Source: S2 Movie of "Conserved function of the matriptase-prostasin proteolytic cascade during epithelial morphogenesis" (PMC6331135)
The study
The authors examine Notopleural (Np), a predicted membrane-anchored serine protease, in Drosophila embryos. They use CRISPR mutants, tagged proteins, rescue experiments and biochemistry to ask what it does in epithelia, especially in the tracheal (breathing tube) system and its apical extracellular matrix.

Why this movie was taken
It follows a living embryo homozygous for the Np loss-of-function allele NpP6; a companion movie shows an embryo without the mutation. Both carry dpy::YFP, which tags the endogenous matrix protein Dumpy (green), a component of the material inside the tracheal tube. The grey image appears to be transmitted light. The view is a single panel showing a dorsal trunk, a main tracheal tube, at stage 17, starting about 19.5 h after egg laying. Confocal imaging at 22°C; the printed clock runs from 0 to 210 min, over 22 frames (about 10 min apart). Scale bar 10 µm.

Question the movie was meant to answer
In an embryo lacking Np function, what happens over time to the Dumpy signal in the tube and to the tube's contents?

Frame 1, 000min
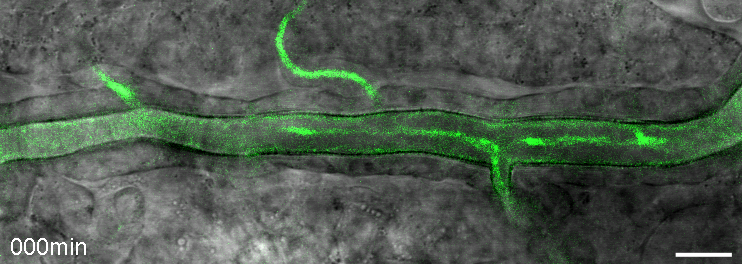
The dorsal trunk is an epithelial tube one cell layer thick, and its apical surface faces the lumen. The cells show as pale bands flanking the channel, and the dark lines bordering the lumen probably mark the apical surface and its cuticle. While such tubes grow, they are known to secrete a chitin- and protein-rich matrix that helps set their diameter and length. Dumpy, a giant, elastic zona pellucida-domain protein, is part of it. Late in normal embryogenesis the cells clear this material, then remove the liquid as gas fills the airway. Np could act from the epithelial membrane by cutting matrix proteins, so this mutant tests whether the matrix can be released and cleared, and the tube emptied, without it.

At the start, the NpP6 trunk is open and continuous but still contains Dumpy. Tagged Dumpy forms an interrupted axial strand with brighter clumps, plus weaker signal through the lumen and along its margins. It is concentrated in the narrow side branches, and one strand runs from the trunk into a branch. The more even signal toward the trunk's ends may partly reflect the tube leaving the focal plane. The lumen lacks the strong refractile contrast of gas, so it is probably still liquid-filled. One frame cannot show whether clearance has begun or is delayed.

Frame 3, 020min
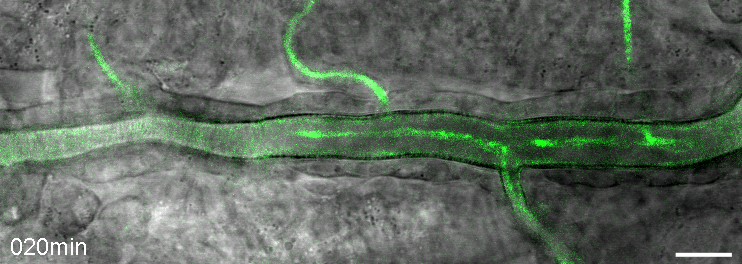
The mutant tube keeps its luminal matrix over these 20 minutes. The axial Dumpy strand and its bright clumps persist, and they keep nearly the same spacing from one another and from the branch junction while the whole trunk shifts slightly. Material drifting freely in liquid would probably rearrange, so Dumpy more likely sits in a cohesive, gel-like network, perhaps held in place by its continuity with the strand entering the branch. The strand looked fainter in places at 10 min but recovered, so that was not clearance.

Dumpy also remains concentrated in the side branches. The branch segment that now stands out above the trunk was faintly visible before, so it has probably moved into focus rather than filled with new Dumpy. The lumen keeps its width and still shows no gas boundary. Twenty minutes without visible clearance fits a need for Np in matrix release, but is too short to separate a block from normal timing.

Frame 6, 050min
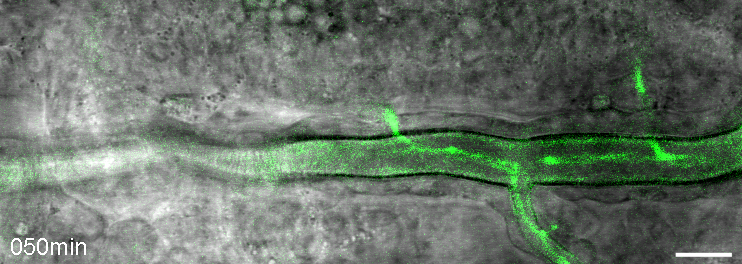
The mutant trunk still retains its Dumpy matrix at 50 min, with no visible clearance or gas filling. Where the walls stay sharp, the axial strand and the clump just past the lower branch junction persist. The strand now meets the plug in the middle upper branch at the trunk wall. Beyond the lower junction it meets a hooked plug that points toward the next upper branch, although that branch's own strand ends short of the wall in this section. The middle link was probably there already and has been revealed by a change in focal plane, and it supports a cohesive network anchored through the branches.

The apparent losses are not good evidence of degradation. The middle upper branch's long curve fades by 30 min, while the trunk wall beside it is still sharp, so the branch has probably slipped out of the section on its own. The farthest clump and the first upper branch's strand disappear between 40 and 50 min, as the trunk wall near them blurs. Beside the lower branch, a bright speck on its wall and another just outside become distinct by 40 min, perhaps Dumpy in a fine side twig.

In the grazing part of the trunk, the epithelium's apical surface shows fine cross-striations, faintly visible earlier. These are probably taenidia, the cuticular ridges that reinforce the airway. If so, these cells can pattern cuticle without Np function while still failing to empty the lumen so far.

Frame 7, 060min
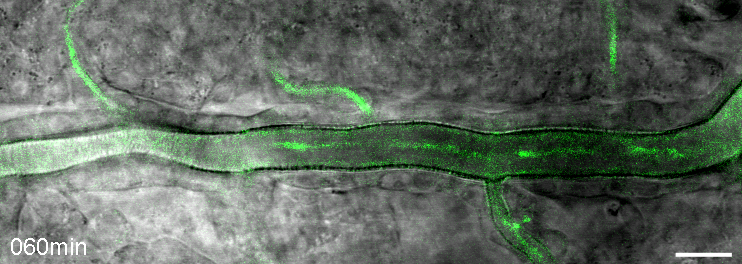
The mutant trunk still holds its Dumpy matrix after an hour, and signal that seemed lost at 50 min is back. The clump farthest from the lower branch and the long strands in the upper branches reappear together as the neighbouring trunk wall sharpens. That supports movement in and out of focus rather than degradation, since fresh secretion would be unlikely to restore them all at once.

The axial clumps keep almost the same spacing from one another and from the lower branch junction although the trunk has shifted, so the material still behaves as a cohesive gel. Dumpy in the upper branches now looks separate from the axial strand. This may be only the new optical section, so it is not evidence that the matrix has been cut or released.

The epithelium's apical surface again shows fine, regular serrations where the section grazes it, consistent with taenidia. The paler lumen there grades smoothly into the rest without a gas–liquid boundary, so the tube is probably still liquid-filled.

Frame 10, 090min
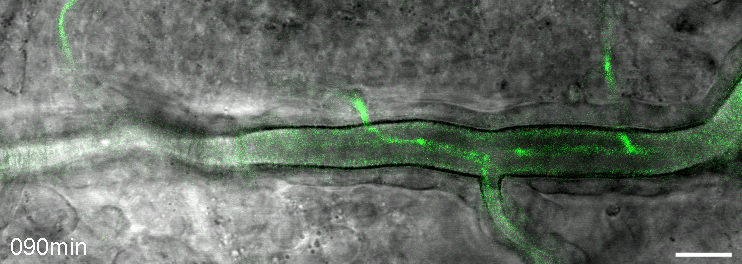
The NpP6 trunk still retains its Dumpy matrix at 90 min, and that matrix again appears as one connected network. The axial strand runs from the plug in the middle upper branch, through the trunk, and into the lower branch. Beyond the lower junction, the hooked plug again reaches from the upper trunk wall into the lumen, below the third upper branch. The separation seen at 60 min was therefore probably only optical. The strand's link with the lower branch shows by 70 min, while the hooked plug comes, goes and returns between 70 and 90 min, too reversible for cutting and resecretion.

The clump farthest from the lower branch is dimmer by 70 min and disappears by 90 min as the neighbouring wall blurs, so its loss is again not evidence of degradation. The clump just past the lower junction stays in place throughout.

The lumen keeps its width, about 8 µm, and has no gas–liquid boundary. A persistent transverse line with slight Dumpy signal marks a fixed site on the trunk, perhaps a junction between tracheal segments, rather than an advancing gas front.

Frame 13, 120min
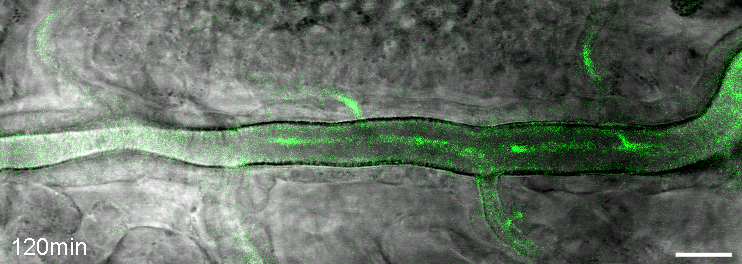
At two hours, the NpP6 trunk still keeps its Dumpy matrix and has not visibly filled with gas. The axial strand and most clumps nearly vanish at 110 min, when the section grazes the ridged apical surface, then return by 120 min in the same order along the trunk. The clump farthest from the lower branch, lost by 90 min, is back too, supporting the earlier view that it had only left the focal plane.

The hooked plug meets the strand in its upper branch at 110 min and looks separate at 120 min. The middle branch's plug now stops at the trunk wall, but these links come and go with the section, so neither shows cutting. The specks beside the lower branch, at 100 and 120 min, lie at the same site along it as at 40–60 min. Loose fragments would be unlikely to stay there for over an hour, so they are more likely Dumpy in a fine side twig or fixed to the branch wall.

More of the trunk is now in focus, with continuous walls and diffuse Dumpy in its lumen, and a second lower branch holding diffuse Dumpy has come into view at the transverse line. Uncleared matrix could be impeding the liquid's removal, but its persistence alone cannot show that.

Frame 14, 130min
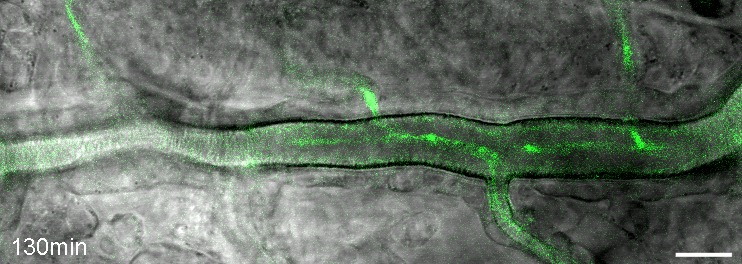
The NpP6 trunk still retains its Dumpy matrix at 130 min, and the strand is again continuous with Dumpy in the lower branch, which now shows a near-continuous column down its lumen. The specks beside that branch are fainter, but the outer one is still detectable at its usual site. It has probably moved partly out of the section, as expected of a fixed deposit or side twig rather than a drifting fragment.

The hooked plug and the clump just past the lower junction move with the trunk by about the same amount as the junction itself, as expected if a cohesive matrix is anchored to the tube. The strand in the branch above the hook now lines up with it, with only faint signal between, so the two are probably still linked outside this section. The clump farthest from the lower branch fades, but it has faded and returned before.

The epithelium again shows taenidia-like ridges where the section grazes its apical surface, and the lumen shows no gas–liquid boundary. Clearance and gas filling therefore remain undetected.

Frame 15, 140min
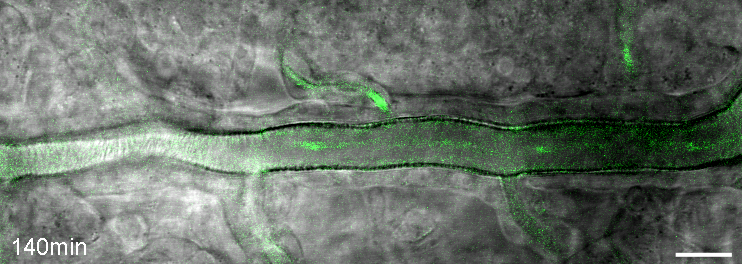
The NpP6 trunk still retains Dumpy matrix at 140 min, and what changed is mainly which parts of it lie in the section. The clump farthest from the lower branch, faded at 130 min, is bright again. The middle upper branch now shows a nearly continuous Dumpy column ending in its plug at the trunk wall. The second lower branch, in view at 120 min and fainter at 130 min, is now its clearest yet, with Dumpy in its lumen, and joins the trunk at the transverse line.

Over the same interval, the axial strand beside the original lower branch, the column inside that branch and the hooked plug fade or disappear. Gains and losses at once suggest tilt or a focal shift more than clearance. Because the central trunk walls stay sharp, though, some local loss cannot be excluded unless the strand returns. The clump just past the lower junction again shifts along with it, so this matrix still seems tethered.

The pale, ridged lumen still carries diffuse Dumpy and grades smoothly into the rest, giving no sign of gas filling.

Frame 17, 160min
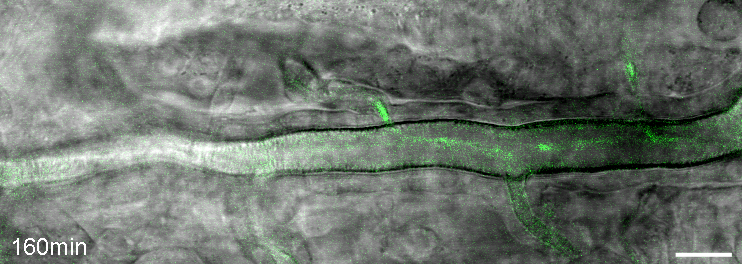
The NpP6 trunk still retains its Dumpy matrix at 160 min. The axial strand between the middle upper branch and the original lower branch, faint at 140 min, is back by 150 min and still bends toward that lower branch at 160 min. The hooked plug returns with it. Their return argues against the local loss left open at 140 min and supports a shift of section.

Other parts leave view instead. The clump farthest from the lower branch fades by 150 min and is indistinct at 160 min, as the ridged apical surface comes into the section there. The long column in the middle upper branch dims, but its dense plug stays at the trunk wall. The clump just past the lower junction persists beside the same landmark, as expected of a tethered gel.

The lower branch now has well-defined walls and diffuse Dumpy across its lumen, so it is not cleared either. Neither it nor the trunk shows a gas–liquid boundary. The continued retention is consistent with a need for Np in matrix release, though the mutant alone cannot show which step fails.

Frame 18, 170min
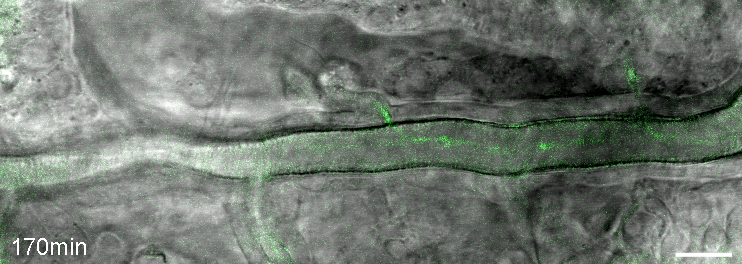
The NpP6 trunk still retains its Dumpy matrix at 170 min. The brightest part of the axial strand and the clump just past the original lower junction hold their places, and the plug in the middle upper branch stays at the trunk wall.

The original lower branch almost disappears, walls and Dumpy together, while the second lower branch, already in view, sharpens and shows signal throughout its lumen. A whole branch leaving view is a shift of section, not emptying. The same shift probably explains the thinner dark lines along the trunk's apical surface and the fading of the strand's bend toward the lost branch.

The hooked plug and several clumps dim while diffuse Dumpy remains across the lumen. Slow dispersal of the gel could look like this, but so could defocus or bleaching, and these structures have recovered before. The lumen keeps its width without a gas–liquid boundary, so gas filling remains undetected.

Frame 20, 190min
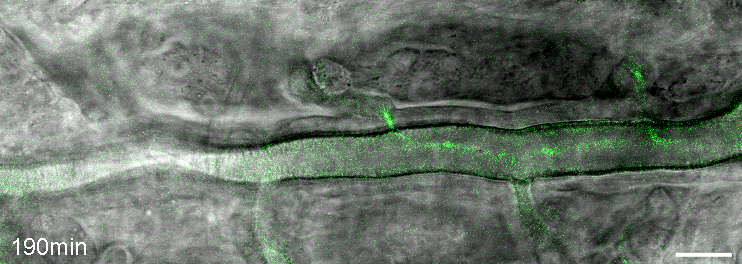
The NpP6 trunk still retains its Dumpy matrix at 190 min, and the recovery of some structures that dimmed at 170 min weakens the idea that the gel was dispersing. The hooked plug and the original lower branch return together by 180 min, the plug then meeting the strand in its own branch. By 190 min the axial strand again joins the middle upper branch's plug and runs toward the lower junction. The recovery is partial: the clump just past that junction holds its place but stays as dim as at 170 min, and the clump farthest from the lower branch has not clearly returned. Bleaching, defocus or slow loss could each contribute. Neighbouring tissues also change outline, as would be expected if body movements were tilting the trunk through the section.

The specks in and beside the lower branch are bright again at 180 min, at their usual site, and fade by 190 min; movement out of the section is likelier than rapid degradation. A pale patch in the ridged part of the trunk at 180 min is gone by 190 min. It was probably not gas, which would be expected to leave the tube with broad, dark refractile walls. The lumen still appears liquid-filled.

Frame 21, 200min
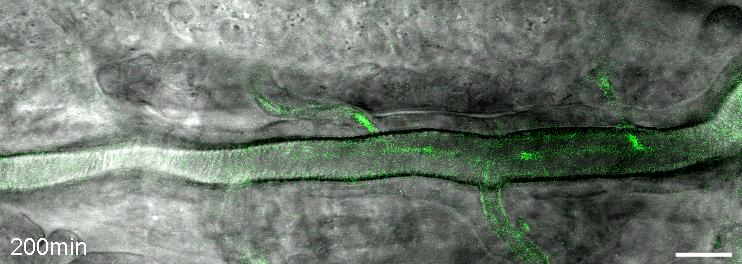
The NpP6 trunk still retains its Dumpy matrix at 200 min. The axial strand, the clump just past the lower junction and the plugs in the upper branches all travel along the body axis with the trunk. Their offsets from the junction change only slightly, as a tethered gel in a bending, tilting tube might. The middle upper branch now shows its Dumpy column continuous with the plug at the trunk wall, and the lower branch regains a brighter column along defined walls. Both are probably better aligned with the section rather than refilled. The plug no longer visibly meets the axial strand, but that link has come and gone before.

The central lumen looks darker and its apical borders thicker, which is worth watching because gas changes how a tube refracts light. However, the darkening grades into the pale, ridged stretches without a front, and diffuse Dumpy remains throughout. A new focal level is likelier, so gas filling is still not established.

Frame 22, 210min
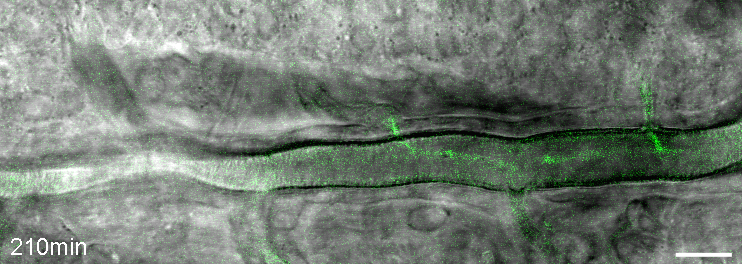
The NpP6 trunk ends the movie with its Dumpy matrix uncleared and no detectable gas filling. The middle upper branch's plug again reaches through the trunk wall to the axial strand, which bends toward the original lower branch. The hooked plug likewise meets the strand in its own branch. The plugs, clumps and lower junction have all moved along the body axis by similar amounts, so the network still behaves as a gel tethered to the tube. Only the clump farthest from the lower branch is still missing.

The long column in the middle upper branch fades while the second lower branch reappears with Dumpy inside, again favouring a change of section. The darker lumen noted at 200 min has not spread; it still grades into the pale end, whose apparent narrowing is probably a grazing section rather than constriction.

In the companion embryo without the mutation, the luminal strand is gone by about 80 min and gas fills the trunk at about 200 min. Retention to 210 min is therefore well outside that embryo's timing for Dumpy, but missing gas is only about 10 min late. Persistent matrix fits a failure of Dumpy release without Np. In other work, Np cuts Piopio, a partner linking Dumpy to the apical membrane (PMC10597583), so an uncut anchor is one possible cause. This movie cannot identify the cut, and a longer one would be needed to separate delay from block.

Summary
The tracheal epithelium surrounds a lumen whose apical matrix, including the elastic protein Dumpy, is known to help shape the growing tube. In normal embryos, the cells later clear this matrix and replace the liquid with gas. In this NpP6 embryo, the trunk already has an open lumen at 0 min, with Dumpy in an axial strand, clumps, branch plugs and diffuse material.

Several structures dim or vanish and then return: the far clump and upper-branch strands at 60 min, most of the strand at 120 min, and the hooked plug by 180 min. Their recovery in the same order points to shifts of focus rather than degradation. Between 0 and 210 min, the clumps and plugs keep their arrangement and move with the trunk; where both are sharp, the hooked plug and the clump past the lower junction stay 19–20 µm apart. This fits a cohesive gel tethered through the branches. Luminal Dumpy signal in 190–210 min is about half that of the first 40 min, and the far clump does not clearly return after 150 min. No gas–liquid boundary appears even where the lumen darkens from 200 min.

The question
Without Np function, Dumpy stays in the trunk and branches for 210 min, partly as a connected strand with plugs (0, 60, 130 and 210 min), and the lumen shows no sign of gas filling. The companion embryo without the mutation behaves differently. Its luminal strand fades by about 80 min, and an even luminal signal brightens at about 84–96 min, then declines. Gas enters at 200 min and crosses the visible trunk within about a minute, leaving broad dark walls. The contrast is strong for Dumpy retention. It is weaker for gas, because the mutant movie stops about 10 min after the control filled. Persistent liquid is inferred from the missing gas contrast. Bleaching, defocus and slow loss cannot be separated in one optical section. One embryo of each kind cannot prove cause or distinguish delay from block. Retention of undegraded luminal Dumpy in Np mutants is also reported elsewhere, with evidence that Np cleaves Piopio, Dumpy's membrane-linked partner (PMC10597583).

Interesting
1. Dumpy strands run from branches into the trunk (0, 130, 210 min), and the clumps keep their order. Branch plugs may anchor the trunk matrix. I am fairly confident of the continuity, less so of tethering. In normal stage 16 embryos, bleached luminal Dumpy did not recover over 56 min (PMC10597583), as expected of an immobile matrix. Laser-cutting a plug and watching for recoil, with volumetric imaging, would test tethering.

2. The apical surface bears fine, regular ridges about 1–1.4 µm apart, probably taenidia (130, 170, 200 min). Cuticle patterning may therefore proceed without Np while clearance fails. I am moderately confident, because their quality cannot be judged here, and their clearer appearance later may reflect focus. Electron microscopy or chitin staining against control embryos would show whether they are normal.

3. In the mutant, the clump past the lower junction and the diffuse luminal signal both fall to roughly half, while the strand persists. In the control, the strand is lost and the lumen then brightens evenly. Np may therefore be needed to turn the strand into soluble material, and the mutant's parallel dimming may be mostly bleaching or defocus. My confidence is moderate for the contrast and low for the mechanism; the brightest mutant clumps were saturated early, so their loss is underestimated. Z-stacks with bleaching controls would measure total Dumpy, FRAP would test whether the diffuse pool is mobile, and blots would detect cleavage fragments.

